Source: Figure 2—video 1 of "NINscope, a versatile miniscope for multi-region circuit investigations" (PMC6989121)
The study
The authors built a light, open-source head-mounted fluorescence microscope with a built-in accelerometer and an LED driver for optogenetics, and tested it in several brain regions of unrestrained mice.

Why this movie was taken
It is part of the basic validation with a single miniscope, mounted over lobule V of the cerebellum. Purkinje cells were virally transduced with GCaMP6f (brighter when calcium rises) and imaged through a GRIN lens on the brain surface. Three panels, order inferred from the caption and frames: left, raw fluorescence after motion correction; middle, the demixed signal (A*C), computed by CNMF-E, showing activity in the spatial footprints of Purkinje cell dendrites; right, simultaneous webcam view of the mouse wearing the miniscope. The caption mentions blue for the footprints, but the supplied frames look grey. Acquired at 30 Hz, played at 3x speed. No clock or scale bar is visible; the full miniscope field is about 786 by 502 µm, but any cropping here is not stated.

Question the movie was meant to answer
Can calcium activity of Purkinje cell dendrites be recorded and separated with this miniscope in an unrestrained mouse, and what does it look like alongside behaviour?

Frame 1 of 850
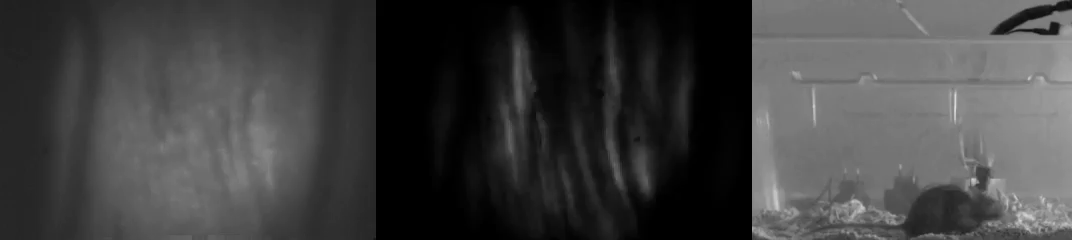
The cells being filmed are Purkinje cells, the sole output neurons of the cerebellar cortex, here in lobule V, a region linked in other work to limb and body movement. Each spreads a flat dendritic tree in the parasagittal plane, so from the brain surface it is seen edge-on as the narrow strips in the demixed panel. Parallel fibres cross these trees and each makes weak contacts. A single climbing fibre from the inferior olive drives each tree so strongly that voltage-gated calcium channels open along the dendrite, about once a second in other recordings. GCaMP6f should report mainly these events, and neighbours sharing olivary input often fire together. The experiment asks whether such signals can be separated while a mouse behaves freely.

At this moment several dendrites carry calcium signal at unequal levels: a few strips are bright, others between them faint. One frame cannot distinguish a fresh climbing fibre event from a decaying transient. Raw fluorescence is a haze from overlapping and out-of-focus dendrites, crossed by dark bands that are probably blood vessels absorbing light; CNMF-E models away much of that background. The mouse is crouched low on its bedding, wearing the miniscope, with no movement yet to relate to the activity.

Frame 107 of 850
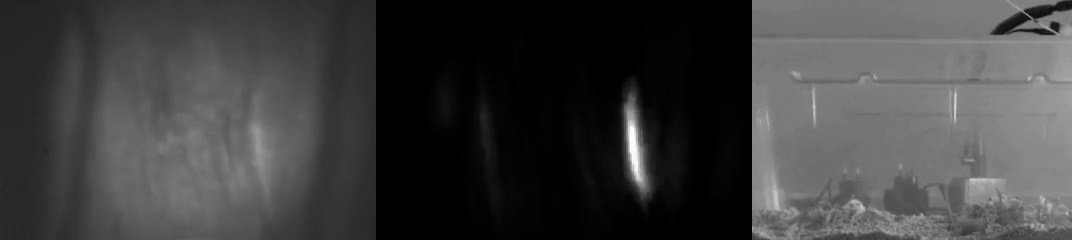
Purkinje dendrites light up in changing groups, then a single lateral tree takes over. The lower cluster and a slanted dendrite brighten as the mouse rears and dim as it crouches again. Central trees follow as it turns, and the field falls nearly quiet when it walks out of view. Several group responses then build, the broadest with a general rise in raw fluorescence. As they end, the lateral tree lights and stays lit, climbing unevenly to its peak just before the current frame while its neighbours go nearly silent. A matching streak in raw fluorescence argues against a demixing artefact.

The likely cause is climbing fibre input opening calcium channels along the tree. Strong transients here typically lose about half their signal within two frames, so a tree lit for more than ten frames has probably received several events that sum. A longer olivary burst or added parallel fibre drive could enlarge each one. Silent neighbours suggest that olivary synchrony is not obligatory.

The groups and the lateral flash after the mouse leaves cannot be matched to a movement, but they continue without any visible one.

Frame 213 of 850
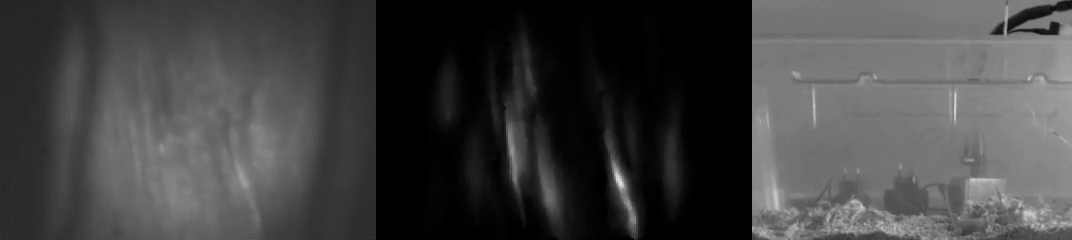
Purkinje dendrites alternate between group activity and firing by a few cells. At least three times many neighbouring trees carry calcium signal together, and raw fluorescence brightens broadly in the first and last of these. The lower cluster dominates early and returns late; in between, an elongated strip and then upper trees lead, so membership changes. The lateral tree that dominated earlier goes dark after the first group, then flashes again several times, sometimes almost alone and sometimes just after a group. The quietest stretches fall between the first two groups and again before the later ones. Now a slanted dendrite is brightest, with a matching raw streak, while a few others glow more weakly.

The recurring but variable partners fit olivary neurons, electrically coupled in other work, sending near-synchronous climbing fibre input to neighbouring Purkinje cells. Synchrony is not obligatory, as the lateral tree showed, but grouped activity does occur. GCaMP6f decay could make events a few frames apart look simultaneous, and overlapping out-of-focus dendrites could widen the groups.

The mouse stays out of view; a thin line beside the overhead cable, possibly its tether, shifts, so it may be moving, but no specific action can be linked.

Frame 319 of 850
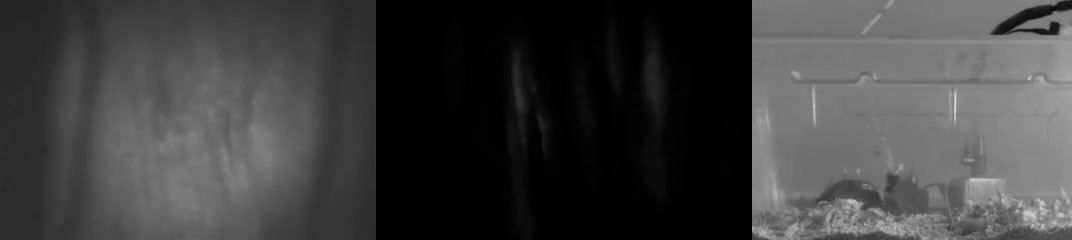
Purkinje dendrites hand activity from one set of trees to another as the mouse crosses the cage, with the lateral tree giving the strongest flashes, then nearly all fall quiet. The slanted dendrite fades as the animal's head re-enters view, leaving upper central trees. A broken central tree then lights with several others, with a raw streak, while the mouse is still at the cage edge. As it walks in, the lateral tree flashes more brightly than at any earlier point. It flashes again, with the lower cluster, while the mouse pauses in mid-cage and turns its head, and the cluster then leads another group. At the far side the lateral tree returns with a more distant pair. Now the mouse has turned back and only faint signal remains.

Climbing fibre input probably recruits shifting olivary groups, with calcium clearing after each event. Brain movement is a weak explanation, because selected trees change while the vessel shadows stay in place. In head-fixed mice, locomotion increases co-activation of dendrites in this region (PMC3411825). Here strong responses come both in walking and in the pause, and average activity is only slightly above that while the mouse was out of view, so walking alone is not the cause.

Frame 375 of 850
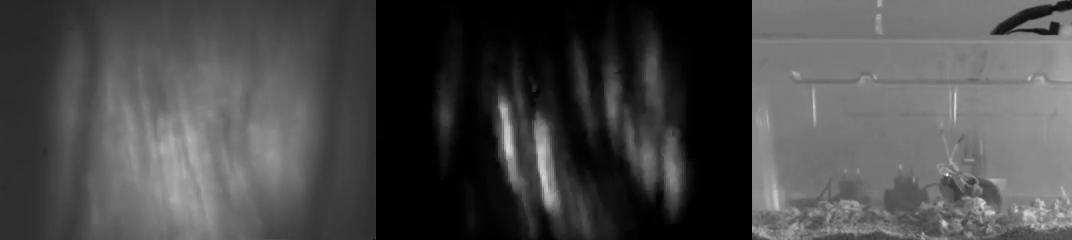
Purkinje dendrites pass activity through small, changing sets, then build in steps to a wide response. As the mouse walks back, several upper trees light and partly clear, and the lateral tree then flashes twice, the second time with the lower cluster. After the animal stops and turns toward the camera, lower trees and then a slanted dendrite brighten in turn, and the lateral tree, slanted dendrites and a tree across the field fire together. From there activity hardly clears: one of the two central trees that are now brightest flashes, partly fades and rises again, and its neighbour joins it as a group farther to one side becomes active.

Raw fluorescence shows matching streaks on a broad brightening, while the vessel shadows stay put, which argues against lateral brain motion. Overlapping climbing fibre volleys a few frames apart are the likely cause, rather than one sudden event, with out-of-focus Purkinje dendrites probably adding to the diffuse rise.

The mouse stays roughly in place during this strongest response of the interval, shifting its head and posture, so walking is not required. A postural or sensory trigger is possible, as is spontaneous olivary synchrony.

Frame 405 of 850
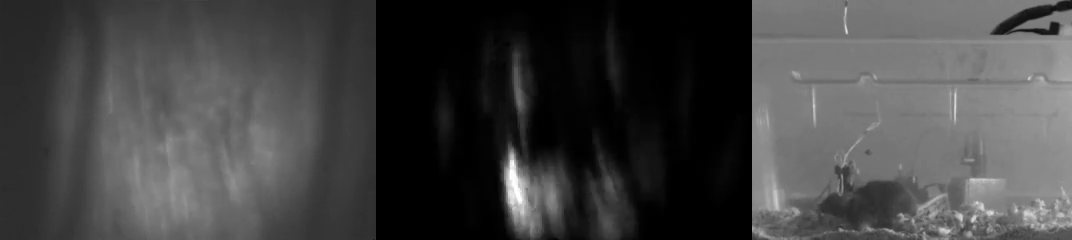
Purkinje dendrites fire three wide responses in quick succession, before, during and after a short walk, and then narrow to a few trees. The first peaks just after the interval opens, while the mouse is still in place facing the camera, and spans trees across the field with the broadest raw brightening so far. It clears except for the lower cluster, which stays active as slanted dendrites join it. While the mouse is walking, an elongated strip, the lower cluster and the slanted dendrites fire together, and raw fluorescence brightens again. Signal falls as the animal slows. Once it has stopped, a broad lateral patch flashes and then a third wide response follows. Now, with the body nearly still, a lower tree dominates with an upper central tree and weaker neighbours.

The repeated return of the lower cluster with different partners suggests climbing fibre volleys from flexible olivary groups rather than one fixed assembly, though CNMF-E may divide overlapping trees imperfectly. Declines probably reflect calcium removal plus GCaMP6f decay.

Two of the three responses come with the mouse in place, so walking may contribute but cannot be the main requirement.

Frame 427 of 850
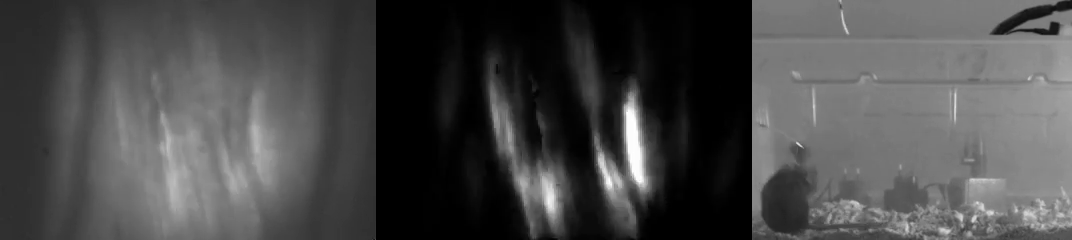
Purkinje dendrites fire one wide response, pass through brief regroupings, and then fire as a large group as the mouse sits partly upright. Just after the interval opens, with the mouse still low, the lower tree fades while an upper central tree, a lower slanted group and an outlying tree brighten, with a broad raw rise. The lateral tree then flashes with the slanted dendrites as the mouse lifts its head and turns. As it walks to the cage end, nearly all the trees dim. An elongated central tree lights almost alone, followed by the lower cluster and slanted dendrites, which partly fade. As the mouse lifts, the lower cluster, an elongated strip and a broken central tree fire first, with new raw streaks; the lateral tree and slanted dendrites join one step later, now.

The lateral tree and slanted dendrites fire together twice, but the lower cluster accompanies them only the second time. Probably, coupled olivary neurons form a recurring subgroup that sometimes merges into a wider, slightly staggered climbing fibre volley. Lifting could recruit that volley through postural or vestibular signals, but this is one coincidence, and the earlier wide response came without it. The near-quiet walking phase further weakens a simple link to locomotion.

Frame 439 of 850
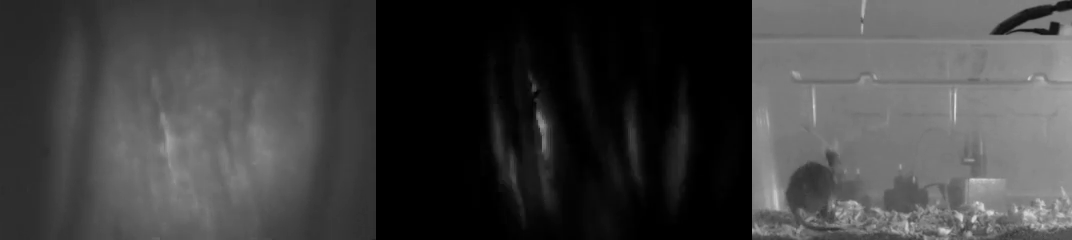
Purkinje dendrites clear the large shared response, then are recruited again in a smaller sequence as the mouse makes a fuller rear. As the animal drops and turns, the lower cluster and slanted dendrites dim first. The lateral tree stays bright longer before fading, consistent with a larger or later calcium load. Central trees then carry moderate signal while the lateral tree is dim. That tree flashes afresh as the mouse rises and declines while it is upright, when a central tree becomes brightest. Once the mouse is down, most signal has cleared and a more distant lateral tree glows weakly.

The lateral tree's return during a second rise modestly supports a postural or vestibular influence on its olivary input. However, this taller rear brings a group response about half as strong, so the volley does not simply scale with body height. The central tree's raw streak persists through most of the interval but was absent just before the shared response, and its signal partly falls and rises again. Repeated climbing fibre events probably keep it lit, rather than high resting fluorescence.

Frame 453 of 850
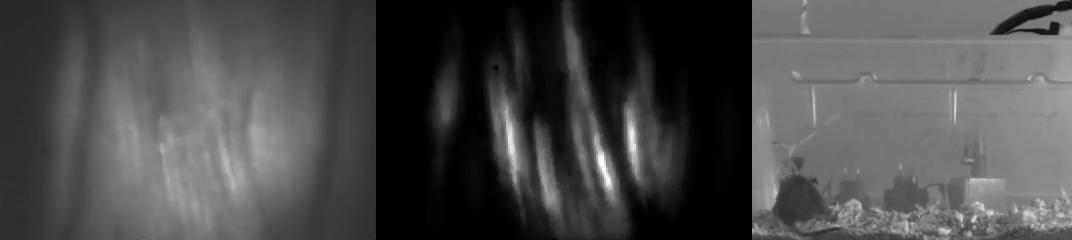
Purkinje dendrites fire two wide, differently composed responses while the mouse drops low and turns toward the cage end. Lower trees beside the slanted dendrites and some upper trees carry signal first as the central tree fades. The lateral tree then flashes strongly for several frames, with a matching raw streak, and lower trees join it until much of the field is lit. As it declines, the lower cluster becomes brightest and stays so while the lateral tree dims further. The slanted dendrites, a tree on the opposite side and the lateral tree then rise together in the second response, with raw fluorescence brightening broadly.

The lateral tree's second rise before full clearance probably reflects a new climbing fibre event on residual calcium and GCaMP6f decay. The final rise spans separated trees, fitting a wider olivary volley. Both lateral flashes occur with the body low, weakening the proposed tie to rearing; turning or head movement could contribute, as could spontaneous synchrony. The first response is already wide while the mouse barely moves, which favours a trigger that the webcam does not show.

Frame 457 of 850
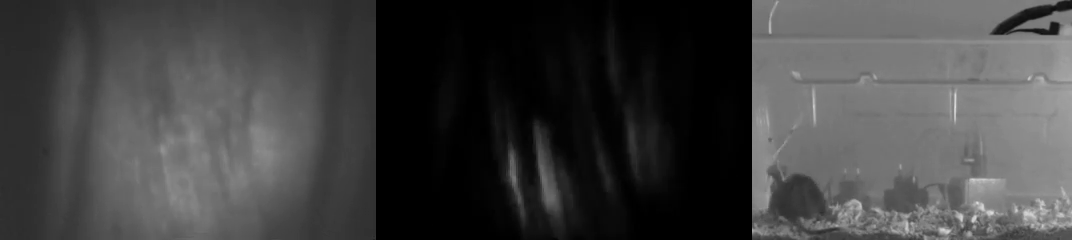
The broad group response ends and Purkinje activity narrows to two neighbouring trees near the lower centre. The slanted dendrites and the outlying trees on both sides dim first and quickly, while the lower central tree is still brightening. Decay alone cannot explain that rise, so it probably received a slightly later climbing fibre input than its neighbours, making the volley staggered. It then loses signal too, but with its neighbour remains the most active tree now.

In that neighbour, the bright zone drops to a thinner, lower strip, with a new raw streak there as the slanted dendrites' streak fades. This probably reflects an adjoining dendrite taking over rather than calcium travelling along one tree, although imperfect separation of overlapping footprints is possible.

The mouse stays low at the cage end, its body nearly still while its head and miniscope tilt toward the wall. Head movement could have influenced the late event, but the wider decline needs no behavioural trigger: calcium clearance and GCaMP6f decay would suffice.

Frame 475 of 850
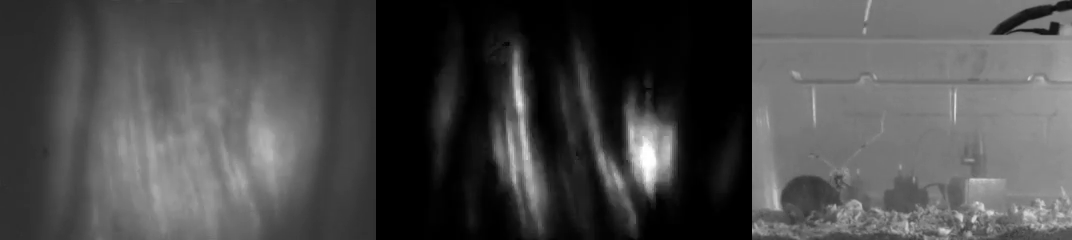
Purkinje dendrites fire as a tall rear begins, weaken as full height is reached, then fire strongly again while the mouse is still upright and after it drops. As the mouse rises, the lateral tree flashes with a slanted dendrite and a lower tree across the field. These fade as it stretches up, leaving modest central activity. With the body still held tall, central trees and the lateral tree then fire together more widely than at the onset. Once the animal drops, the lateral tree dims and a strip across the field leads, with a slanted dendrite, before the widest response of the interval spans both sides with the mouse crouched.

The lateral tree's return at another rise fits an association with rearing onset, but its flashes at full height and in low postures show that rising is not required. Vestibular, limb or neck signals could recruit olivary groups at each phase; spontaneous volleys would look the same.

The final lateral patch is broader than that tree's earlier narrow flash and matches a diffuse raw glow. It probably includes adjoining or out-of-focus dendrites, imperfectly separated by CNMF-E, so its brightness need not mean a larger calcium rise in one cell.

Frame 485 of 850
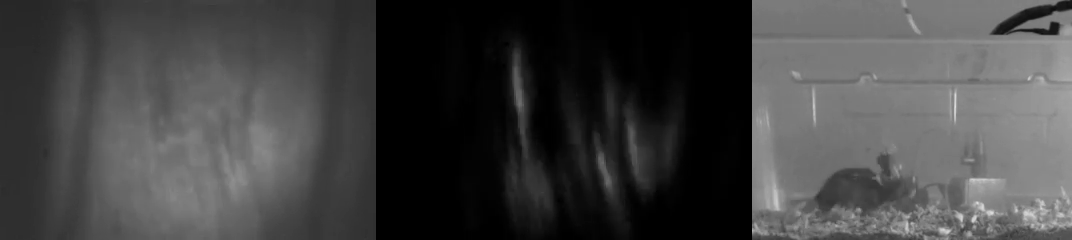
Purkinje dendrites clear the wide response through two further, differently composed groups, then fall towards quiet as the mouse turns and walks out along the cage. The broad lateral patch loses about half its signal first, while a lower tree across the field and an elongated neighbour flash. A narrow tree at the patch's inner edge then flashes with a central slanted dendrite, the rest of the patch staying at a lower level. This supports the earlier view that the patch mixed several sources. As those signals decline, a neighbouring slanted dendrite and a lower strip brighten, so recruitment is again staggered. Now most trees are dim, yet the upper central tree, nearly dark during the later group, has relit.

These changes probably reflect successive climbing fibre volleys from overlapping olivary groups, followed by calcium clearance and GCaMP6f decay. The first group comes while the mouse is still crouched and the second as it turns out of the crouch; signal falls as it starts to walk. That sequence could fit a response to movement transitions, although spontaneous olivary activity could produce it too.

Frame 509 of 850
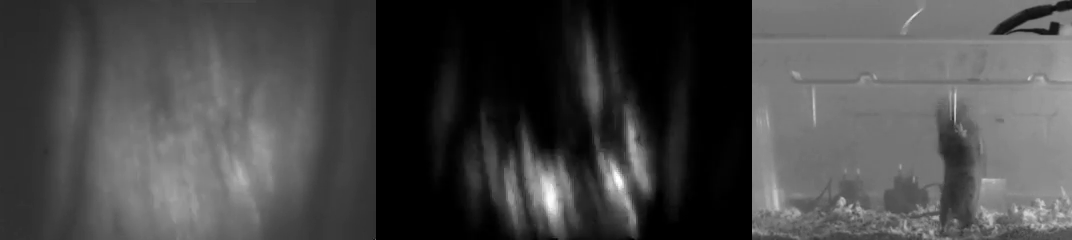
Purkinje dendrites fire three broad group responses, two with the mouse low on the bedding and one, differently composed, while it is fully upright. The first spans the lateral tree, slanted dendrites and a tree on the opposite side, with matching raw streaks, as the mouse walks. After a partial fade, the opposite tree and lateral tree flash together. The second broad response then joins the lower cluster with the lateral tree while the animal is still crouched. As it lifts, these decline and upper central trees light. By full height the lateral tree has dimmed and a slanted dendrite is brightest at its lower end. Activity halves, and then the lower cluster flares with the slanted dendrite while the mouse remains upright, the lateral tree partly recovers and faint outlying trees appear on both sides.

This late rise probably reflects a fresh, wide climbing fibre volley, as residual calcium cannot explain it. It occurs during held height, although forelimb contact, balance adjustments or spontaneous synchrony could contribute. The lower cluster and lateral tree both fire before lifting begins, which loosens any tie to the start of rearing; preparation for the rear remains possible.

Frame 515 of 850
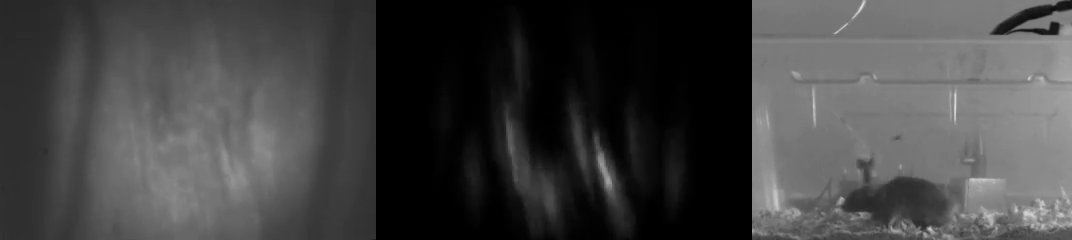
Purkinje dendrites break up the wide response in sequence as the mouse comes down from its rear, with new trees firing while others clear. As it starts to tip, the upper central tree and slanted dendrites dim, but the lower cluster stays bright and an elongated tree on the cluster's far side flashes, with a matching new raw streak. During the drop, the lower cluster and that tree fade, and a slanted dendrite that had been nearly dark becomes brightest while its neighbour recovers. With the mouse low on the bedding, mainly that neighbour and a weaker tree across the field remain active.

The fresh rises imply successive climbing fibre inputs to different olivary groups, not one volley decaying at different rates. Lowering could recruit them through vestibular, neck or limb signals, partly reviving the idea that changing posture matters, although spontaneous olivary activity remains possible. No wide response is visible once the mouse is down, so regaining the low posture does not by itself sustain group firing.

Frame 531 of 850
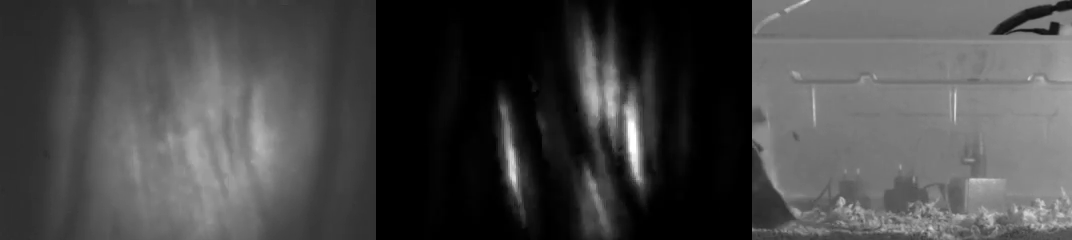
Purkinje dendrites shift activity from the slanted trees to a pair on the opposite side of the field, then fire as a wide group as the mouse rises at the cage end. The slanted trees fade while the animal is low. The opposite pair and the lateral tree then brighten, and as the mouse walks off the pair dominates while the lateral tree clears. By the time it reaches the wall, the pair has dipped and one of its strips has brightened again, almost alone. Now the lateral tree flashes afresh with upper trees beside it and a lower slanted dendrite, the strip stays bright, and raw fluorescence brightens broadly.

This fast recruitment, which doubles the total signal in one step, probably reflects a near-synchronous climbing fibre volley. The pair's dip and return instead suggests repeated inputs, though CNMF-E may be dividing one source.

The narrowing to one strip before the volley makes its onset clear, and it coincides with rising, so postural, vestibular or wall-contact signals could contribute. The lateral tree's earlier low-posture rise again shows that rearing is not required, and the mouse is now only partly in view.

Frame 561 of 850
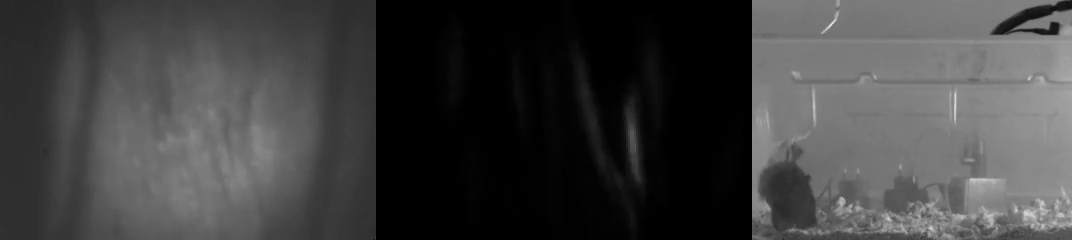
Purkinje dendrites clear the wide response and become mostly quiet while the mouse is up against the wall, with only weaker, changing groups firing. The strip on the opposite side and the lower slanted dendrite dim first. The lateral tree stays brightest for a few frames longer, with an upper tree beside it, consistent with a larger calcium load or a further event. As the mouse dips briefly from the wall, a lower strip across the field flashes and upper trees relight, and scattered trees follow when it stretches up again. Activity then drops to about a quarter of the volley. A more central tree and the lower cluster rise modestly together, a new event because they were dim just before, and signal falls almost to nothing while the animal still stands. Now that it is down and turned back into the cage, the lateral tree relights with a weaker slanted dendrite.

Sparse climbing fibre input with calcium clearance probably explains the lull. Held height alone therefore does not sustain group firing. Lowering could have recruited the lateral tree through vestibular or limb signals, but the response is small, and spontaneous olivary activity would suffice.

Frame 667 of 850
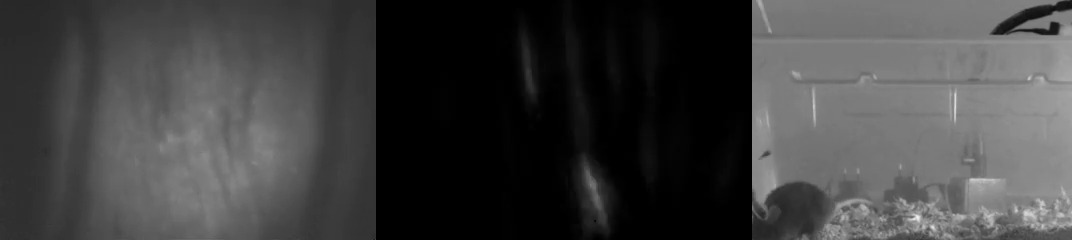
Purkinje dendrites fire a series of moderate groups at the cage end, give one stronger response out in the cage, then settle into sparse activity. With the mouse low by the wall, a central slanted tree flashes, and later the lower trees join outlying trees on both sides. Another group, led by the lower slanted trees, fires as the animal stands up against the wall and fades to faint, spread-out signal within a few frames while it is still up. One outlying lateral tree flashes as it comes down. After the mouse turns back into the cage and stops, the long slanted tree fires first, the lateral tree dominates one step later, and a broken central tree follows, each with raw brightening. Most trees then stay dim as it turns and returns to the cage end. Now a lower slanted tree and a distant upper tree relight weakly together.

Fresh trees brightening as others fade imply successive climbing fibre volleys from overlapping olivary groups. The strongest comes with the mouse low and nearly in place, and a lull follows both standing and crouching, so posture does not set activity. The final pair may share olivary input, although unrelated inputs could coincide.

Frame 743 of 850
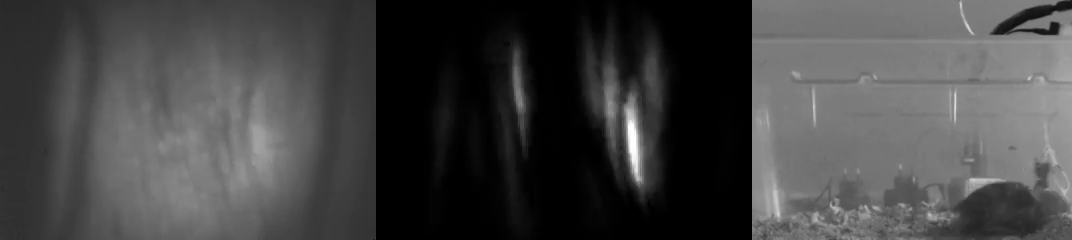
Purkinje dendrites carry modest, shifting activity for most of the mouse's trip across the cage, then fire as a wider group as it nears the far end. The paired upper and lower slanted trees separate first: a central slanted dendrite flashes without them, so their earlier coincidence does not mark a fixed pair. As the mouse turns back into the cage, several slanted and upper trees brighten briefly with a modest raw rise, and dim signal in separated trees accompanies the walk. During a pause, a central tree and a lower strip brighten. The lateral tree flashes weakly twice, and the field falls low again.

The lateral tree then fires with a strip and lower tree across the field, and stays bright for several frames while its partners change. Now it still dominates, with its neighbours and a distant upper tree, and a matching raw glow supports real calcium entry. Because single transients fade faster than this, repeated climbing fibre events or a long olivary burst probably hold it up while successive olivary groups join. Walking alone does not set response strength. Arrival or head movement could contribute, as could spontaneous synchrony, and the low posture again shows that rearing is unnecessary.

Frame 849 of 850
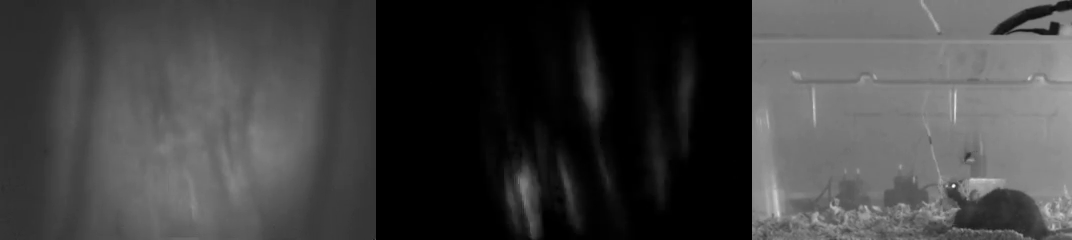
Purkinje dendrites alternate between near-silence and group firing, with one wide response as the mouse settles on the bedding. The lateral tree is the clearest case: it clears as the animal reaches the cage end, flashes again while the mouse is almost out of view, goes dark as it returns, then fires a third time. Its partners differ: mainly lower trees, the brightest of them just before it, the second time, and trees across most of the field the third. A lower tree across the field then flashes, a lower slanted group takes over, a broken central tree relights, and now only modest signal remains in scattered trees.

These are probably separate climbing fibre events from changing olivary groups, each followed by calcium clearance. In the wide response, a long raw streak supports real calcium entry in a tree whose demixed footprint is ragged and broken, so CNMF-E probably captures that dendrite incompletely.

The mouse is low and almost still, with small head movements, when this wide response fires, so neither rearing nor walking is needed. Dendritic signals can be recorded and largely separated during free behaviour, but no single visible action explains them.

